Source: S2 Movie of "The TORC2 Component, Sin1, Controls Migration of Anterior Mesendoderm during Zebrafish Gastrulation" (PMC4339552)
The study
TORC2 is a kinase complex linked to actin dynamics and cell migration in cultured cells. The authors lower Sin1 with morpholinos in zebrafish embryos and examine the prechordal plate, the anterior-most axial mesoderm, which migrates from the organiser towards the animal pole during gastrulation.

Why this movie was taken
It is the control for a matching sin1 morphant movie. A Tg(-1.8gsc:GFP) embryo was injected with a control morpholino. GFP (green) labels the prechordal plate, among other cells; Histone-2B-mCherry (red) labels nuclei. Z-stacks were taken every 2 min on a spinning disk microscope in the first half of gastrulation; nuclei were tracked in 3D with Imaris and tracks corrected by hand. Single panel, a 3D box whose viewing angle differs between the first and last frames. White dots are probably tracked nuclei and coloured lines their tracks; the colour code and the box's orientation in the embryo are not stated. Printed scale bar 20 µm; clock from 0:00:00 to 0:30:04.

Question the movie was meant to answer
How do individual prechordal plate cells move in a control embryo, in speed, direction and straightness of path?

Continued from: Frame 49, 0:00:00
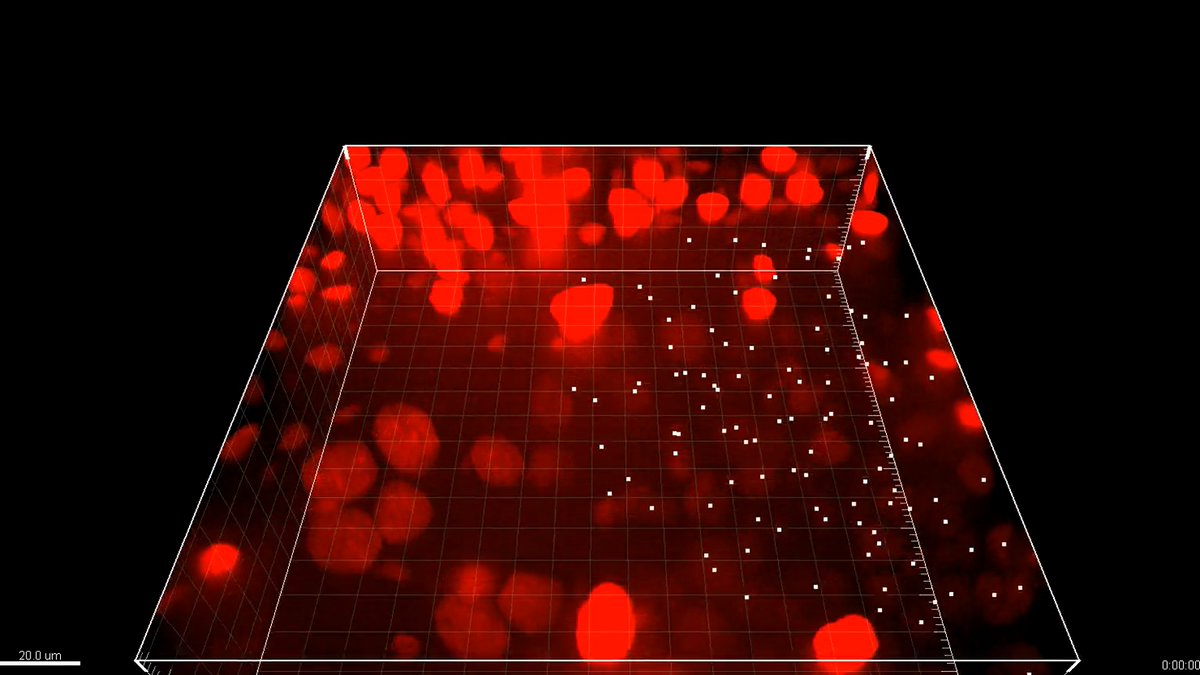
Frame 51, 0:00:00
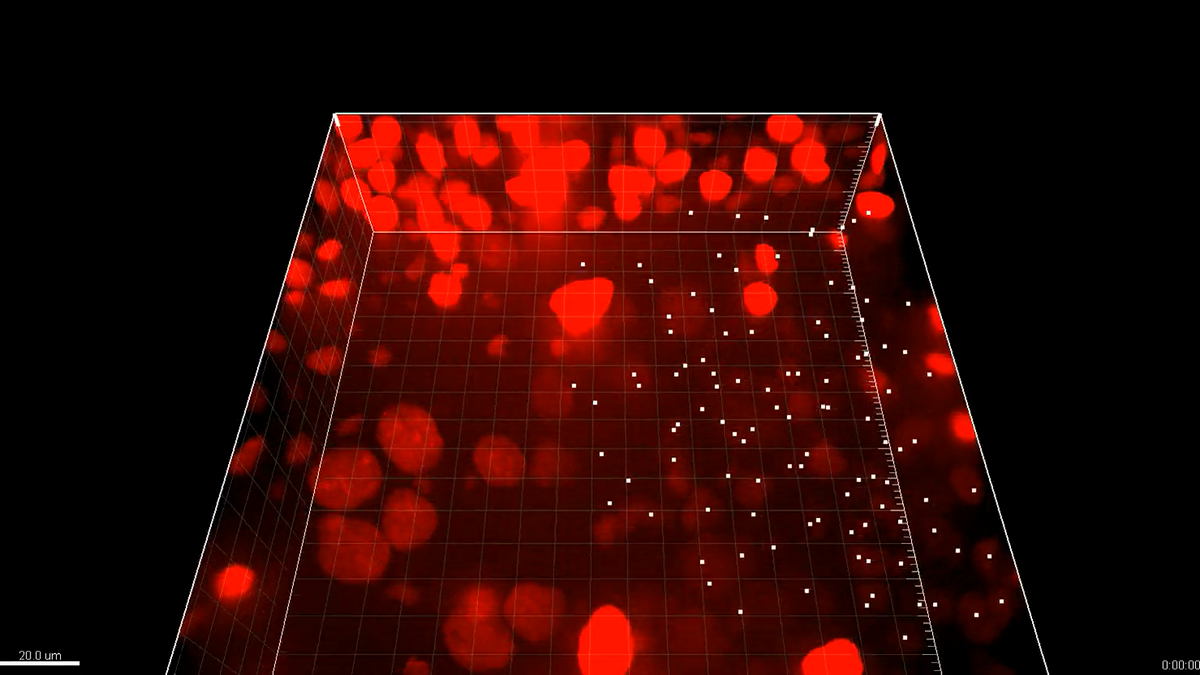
The prechordal plate cells are still held at one instant: the clock reads 0:00:00, no tracks have formed, and marks and nuclei shift only with the viewing angle. Control speed, direction and straightness remain unmeasured.

The steeper view again supports a group lying deeper than the brightest nuclei. Several marked cells around the large tapered nucleus, and beside the small bright pair, shift much farther than those nuclei do, whereas some marked cells nearer the pale nuclei shift about as much as the pale nuclei themselves. Marked cells and pale nuclei therefore probably overlap in depth, as the side view suggested. The four clustered pale nuclei keep nearly the same spacing, so they probably share one level and their narrow gaps are less likely to be a projection effect. That modestly favours yolk syncytial nuclei, although their depth overlap with marked cells argues the other way, so their identity remains unresolved.

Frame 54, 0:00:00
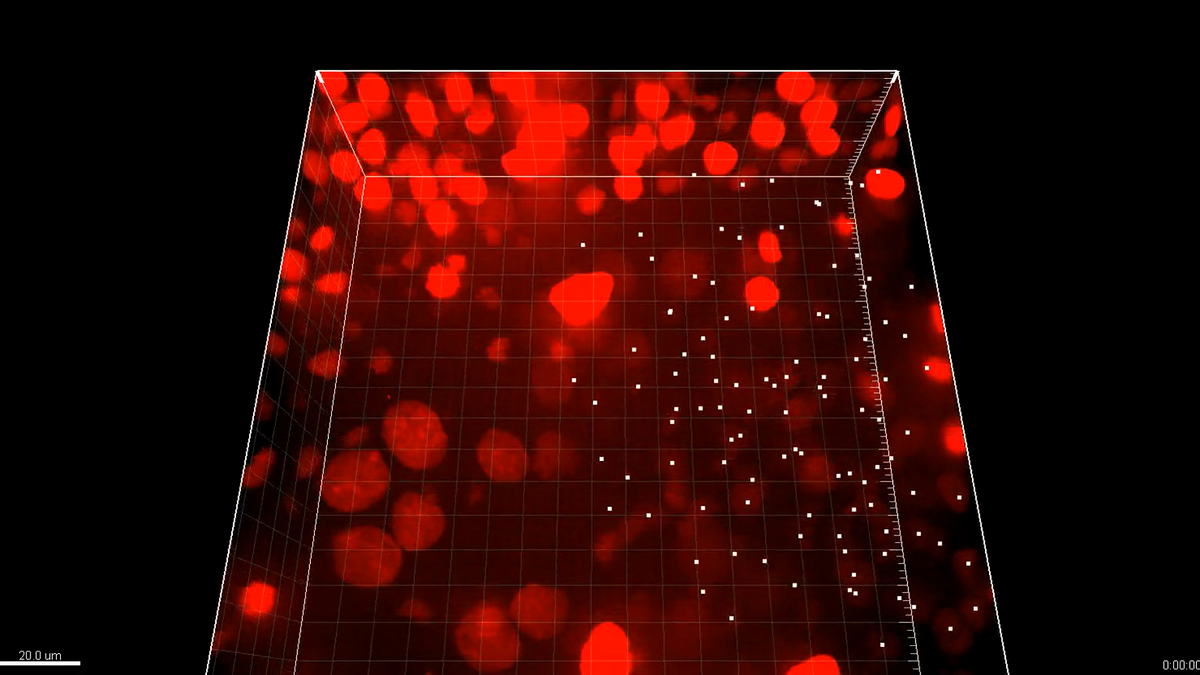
The prechordal plate cells are still at one instant: the clock reads 0:00:00 and no tracks have formed, so control speed, direction and straightness remain unmeasured.

As the view becomes more face-on, two marked cells beside the large tapered nucleus converge until their positions almost coincide, while another close pair a little farther into the group opens up. The converging cells therefore lie at different depths, nearly one behind the other. In a group this thick, a flat projection could confuse such cells or swap their paths, and would hide any movement in depth. Confused identities could also make a straight path look wandering, which is presumably one reason for 3D tracking with hand correction.

The four clustered pale nuclei spread slightly, as expected from reduced foreshortening, and stay rounded and mottled. That remains consistent with interphase chromatin at a similar level, but adds nothing to whether they are yolk syncytial or blastoderm nuclei.

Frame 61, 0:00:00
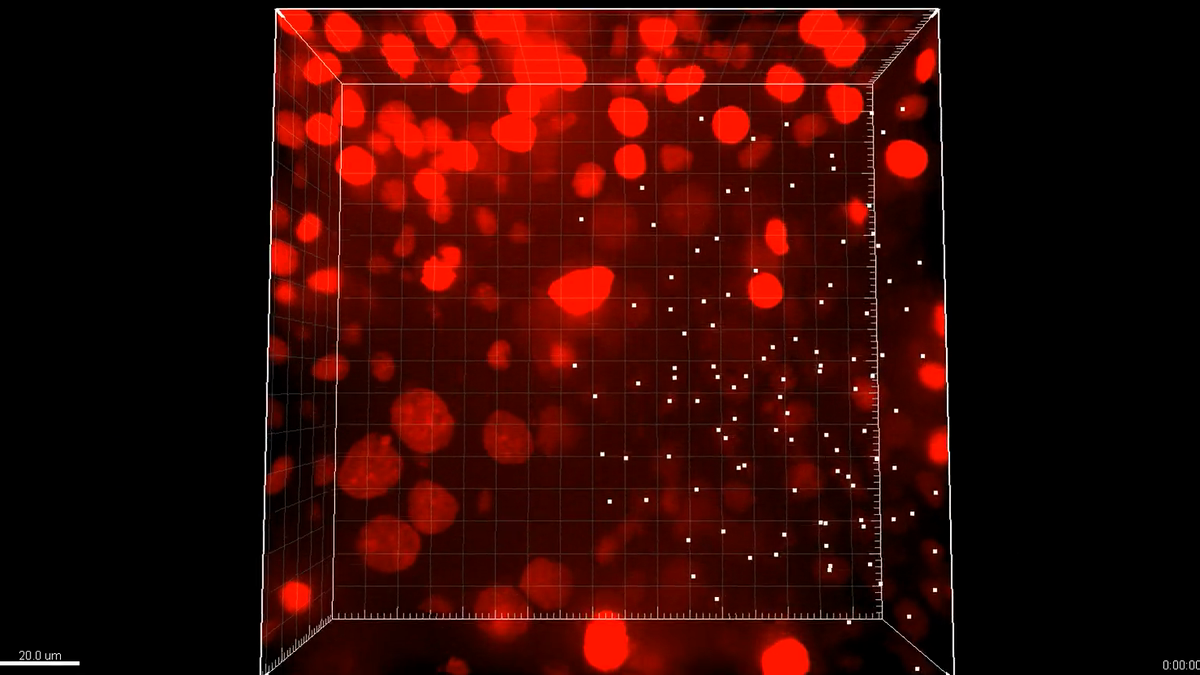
The prechordal plate cells remain at one instant: the clock reads 0:00:00, no tracks have formed, and only the viewing angle changes, so control speed, direction and straightness are still unmeasured.

The nearly face-on view separates the two marked cells that had almost coincided beside the large tapered nucleus, confirming that they lie at different depths. Another mark slides across the rounder nucleus of the small bright pair and emerges on its other side, so it belongs to a different, probably deeper cell.

A broad, very faint H2B-mCherry nucleus just beyond these cells becomes clearer and shifts farther than marks close to it, while the bright pair barely moves. It therefore probably lies beneath the local marked cells. If the near face is the embryo's outside, that position and size would suit a yolk syncytial nucleus, but blur could enlarge its outline. It does not settle the identity of the four clustered pale nuclei, which still overlap the marked cells in depth.

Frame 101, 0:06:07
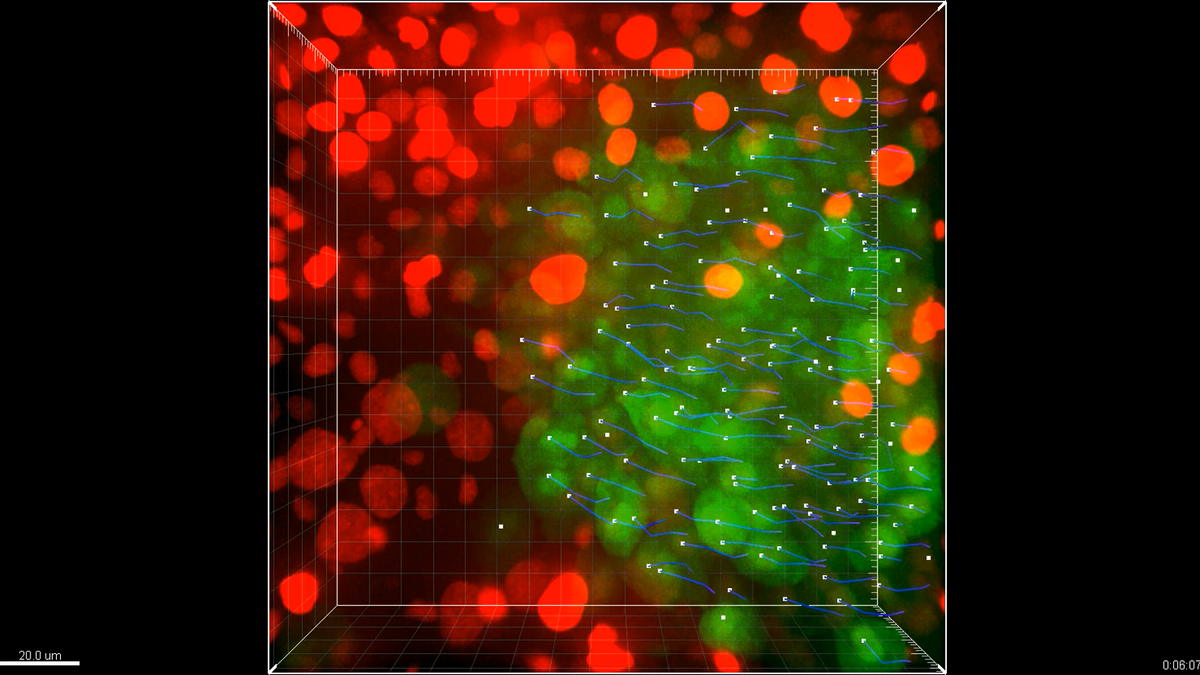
The prechordal plate cells are now visibly migrating, as a coherent stream. Nearly all tracks run the same way, into the gsc:GFP-poor territory holding the large pale nuclei, presumably animalward. Cells cover about 12-15 µm in 6 min, roughly 2.2-2.5 µm/min in projection, within the 2-3 µm/min reported for wild-type prechordal plate (PMC6365057), and the GFP front advances with them. Paths are mostly straight with small bends, and shallow and deep cells keep nearly the same pace, the deepest only slightly slower, as expected if each cell's pull is aligned through its contacts. At least one GFP cell tapers forward, perhaps into a protrusion.

Most marks lie within the GFP domain, supporting their identity. GFP appeared before the clock advanced, so its earlier absence was a display choice, not lack of expression.

The bright nuclei over the plate, probably ectodermal, mostly advance only 2-5 µm, and those ahead of it hardly at all, so the cells outpace them and whole-embryo drift is small. The migrating plate is known to exert friction on overlying ectoderm (PMC6365057), which could drag the nuclei above it. The pale nuclei travel about 5-14 µm, most in the cluster ahead of the plate. Yolk syncytial nuclei are known to move with overlying mesendoderm, so that identity remains plausible.

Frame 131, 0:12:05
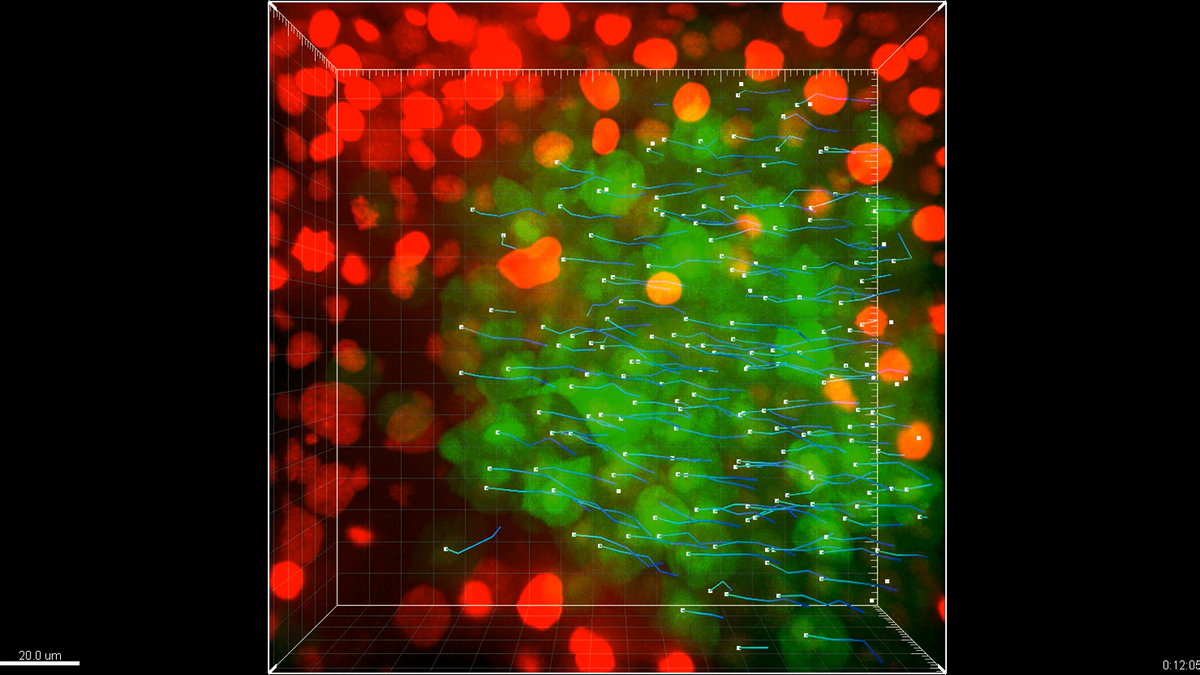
The prechordal plate cells keep migrating as a stream, with no sign of slowing. Well-followed front cells advance about 13-18 µm in 6 min, roughly 2.2-3 µm/min in projection, and the gsc:GFP front keeps up. Tracks stay nearly parallel with shallow bends, so direction is shared and persistent, probably because cell contacts align their protrusions; in other work, prechordal plate cells need contact with the plate for their directional cue (PMC7609436).

Two exceptions show individual freedom. A faint GFP cell ahead of one flank veers obliquely outward, moving little, then about 10 µm in 2 min, then little again. A cell near the large bright nucleus slows and turns sideways. Weaker contact with neighbours could explain both.

Most bright nuclei beside or over the plate shift only 3-7 µm, so whole-embryo drift cannot account for the plate's full advance. A round bright nucleus over the plate travels about 15 µm, although it lay among the superficial bright nuclei in the opening views, so not all of that layer is slow. The pale nuclei move about 10-15 µm, nearly with the plate, consistent with mechanical coupling or a shared migration.

Ahead of the plate, two nuclei turn irregular and clumpy as though entering mitosis, while a knobby one seen from the start has rounded into a smooth oval, perhaps re-forming after division.

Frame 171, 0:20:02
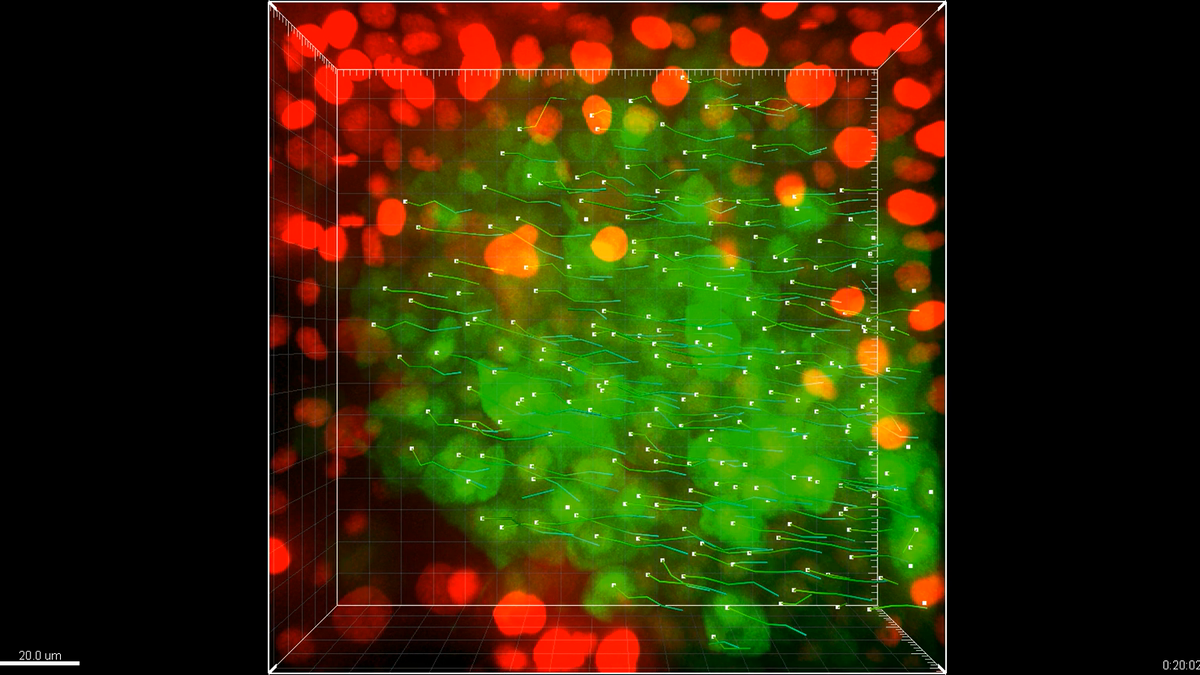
The prechordal plate keeps advancing as a cohesive stream, with modest slowing in some leading cells. Front cells cover about 17-24 µm in 8 min (roughly 2.1-3 µm/min in projection), and a few drop from about 3.5-4 to 1.3-1.8 µm/min, while the plate as a whole stays near 2.3-2.7. Whether this reflects weaker protrusion, stiffer surroundings or movement in depth is unclear.

The cell that had turned sideways beside the large bright nucleus catches up, covering about 9 µm in 2 min before rejoining the stream. Individual deviations can thus be brief and corrected, perhaps by pulling on neighbours. The flank outlier has lost its mark by 14 min; its faint GFP body drifts on ahead of the flank to about 18 min and then fades, so its later fate is unknown.

The round bright nucleus travels about 18 µm obliquely across the tracks, making its assignment to the plate less certain. The large bright one shifts only about 5 µm. A pale nucleus just ahead of the front still advances about 17 µm, keeping close to the plate's pace.

Ahead of the plate, one clumpy nucleus confirms mitosis: its chromatin forms a bar by 16 min, then two parallel bars about 15 µm apart at 20 min, as in anaphase. The other, brighter one probably divided at about 14 min, when its ragged mass gave way to separate bodies.

Track colours change together, so they probably encode time, not speed.

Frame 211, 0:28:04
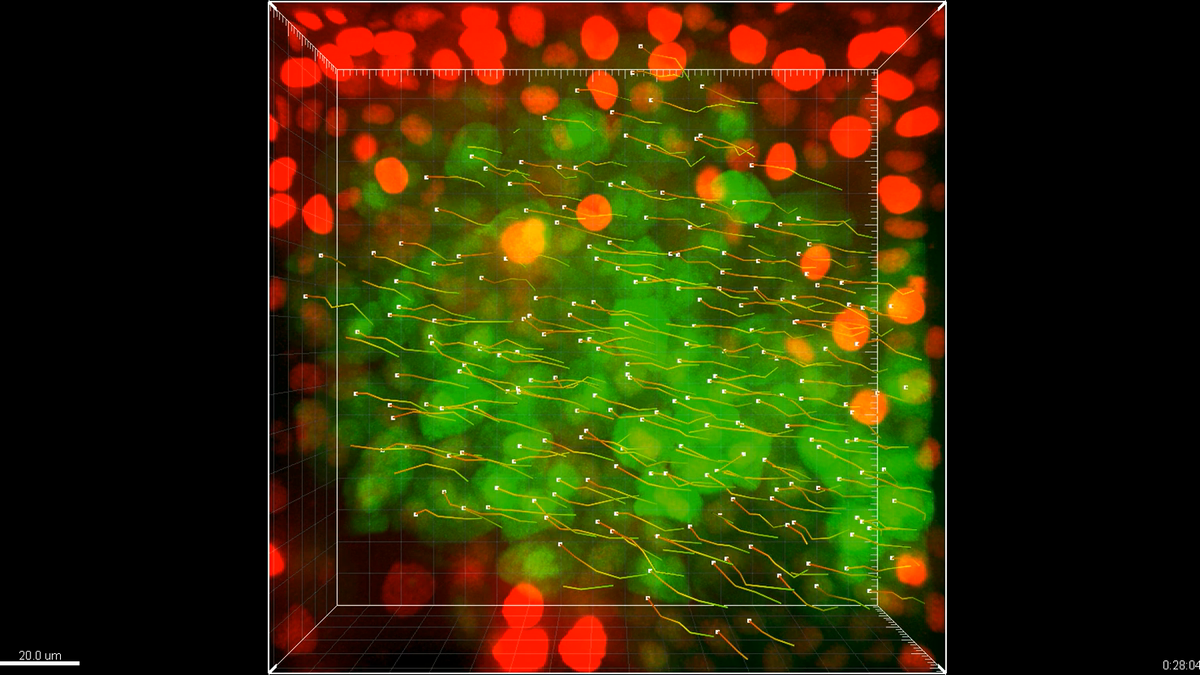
The prechordal plate keeps advancing as a cohesive stream, at about 2.1-2.2 µm/min in projection, a little slower than before, and its paths tilt slightly more to one side. Those in the middle of the plate run roughly 5-15° off the main axis and those on the flank opposite the large bright nucleus about 20°. This is unlikely to be simple convergence to the midline, because the other flank tilts the same way, away from the plate's centre. Unmarked bright nuclei over and ahead of the plate shift sideways in that same direction, typically by 5-6 µm, while advancing only 1-2 µm, so a turn or drift of the whole tissue probably accounts for much of the tilt.

Leading cells do not slow together. The foremost one sidesteps and gains only about 1 µm/min from 24 to 26 min, then resumes at about 2.5; another nearly halts from 26 to 28 min while its neighbours advance. Such unsynchronised pauses suggest that each cell's own protrusions or contacts vary, rather than a shared obstacle, though depth movement could contribute.

The round bright nucleus shifts only about 9 µm, mostly sideways, further weakening its assignment to the plate. One of the paired anaphase bars bends at 24 min and rounds into a small oval nucleus by 26-28 min, so that division was completed; its sister I cannot follow securely.

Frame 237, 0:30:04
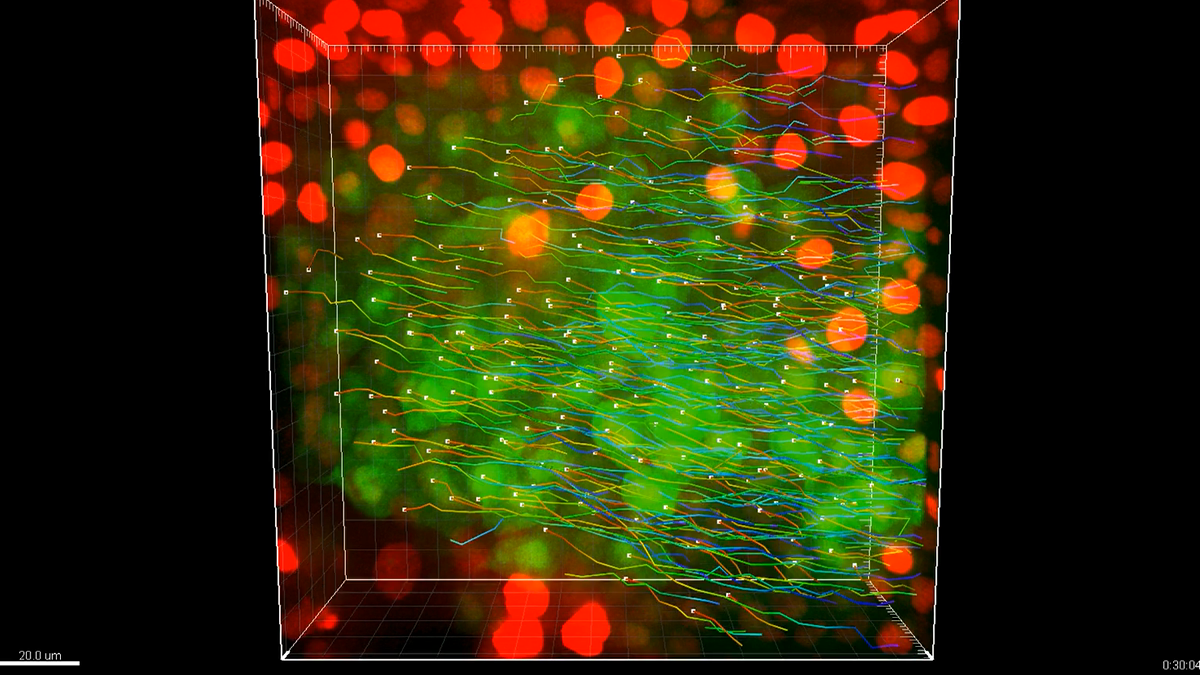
The prechordal plate cells finish the half hour still migrating as a cohesive stream, most leading cells advancing about 3-5.5 µm in the last 2 min (1.6-2.7 µm/min in projection), so there is no sustained slowdown. The slight sideways tilt persists, about 10-15° in most of the plate and 20° on one flank. The leading cell that had halted moves on again, confirming that its pause was brief.

One cell ahead of the front turns sharply sideways towards the plate's midline, moving about 6 µm while gaining less than 3 µm forward, perhaps because it has few neighbours to orient its protrusions. Nearby bright nuclei, including the round one, shift at most about 2-3 µm, mostly sideways, so bulk drift cannot explain the forward advance.

The full tracks, now displayed together, are long, nearly parallel and only gently zigzagging, with few hooks. Control cells thus combine steady speed with shared, persistent direction, probably through contact-aligned, actin-driven protrusion. Whether that needs Sin1 cannot be judged without the morphant. The final tilt of the view adds no biological time.

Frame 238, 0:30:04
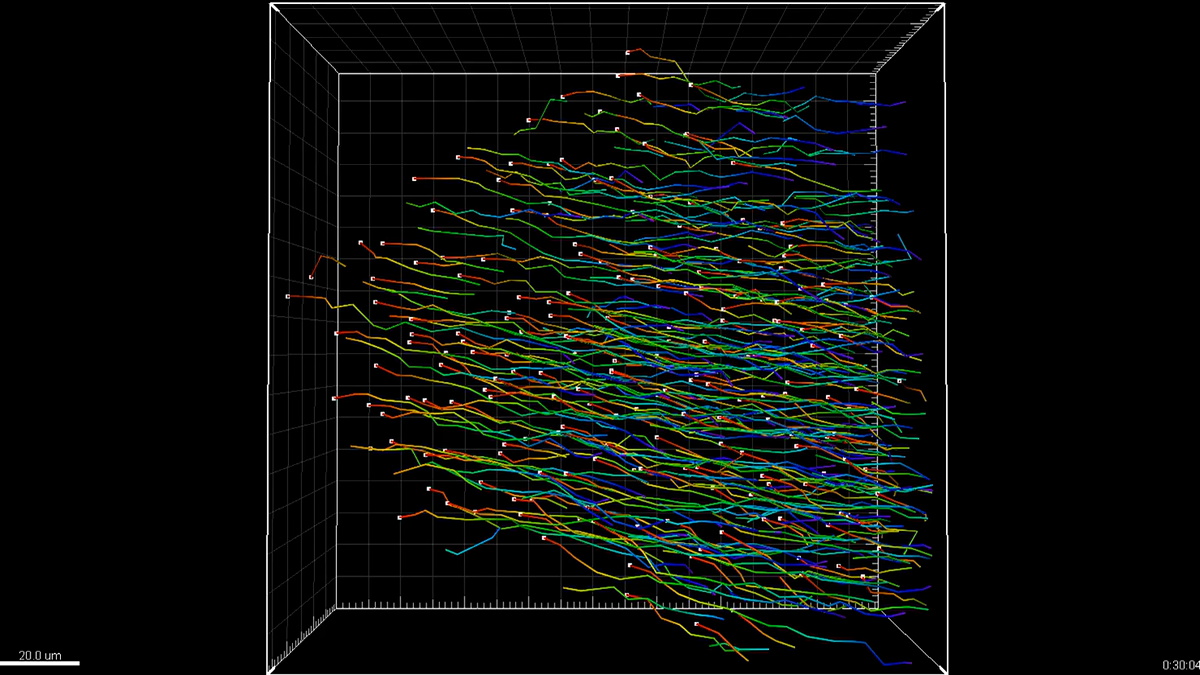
The prechordal plate cells make no further movement here, as the clock stays at 0:30:04; with the fluorescence hidden, their completed paths can be read as a population. Paths run from early to late colours towards the marked ends, confirming that colour encodes time. Many begin at the trailing edge in middle or late colours, so cells kept entering from behind and short paths need not mean slow cells.

Neighbouring paths stay nearly parallel and mostly forward, with small zigzags. One flank runs obliquely, up to about 30°, towards the plate's centre, while the other is nearly straight. This reopens some one-sided convergence on top of shared drift, though perspective may exaggerate it.

Clear hooks are few, mostly at the front and margins, where cells probably have fewer contacts to orient them. Normal migration here is therefore persistent and collective; its dependence on Sin1 needs the morphant comparison.

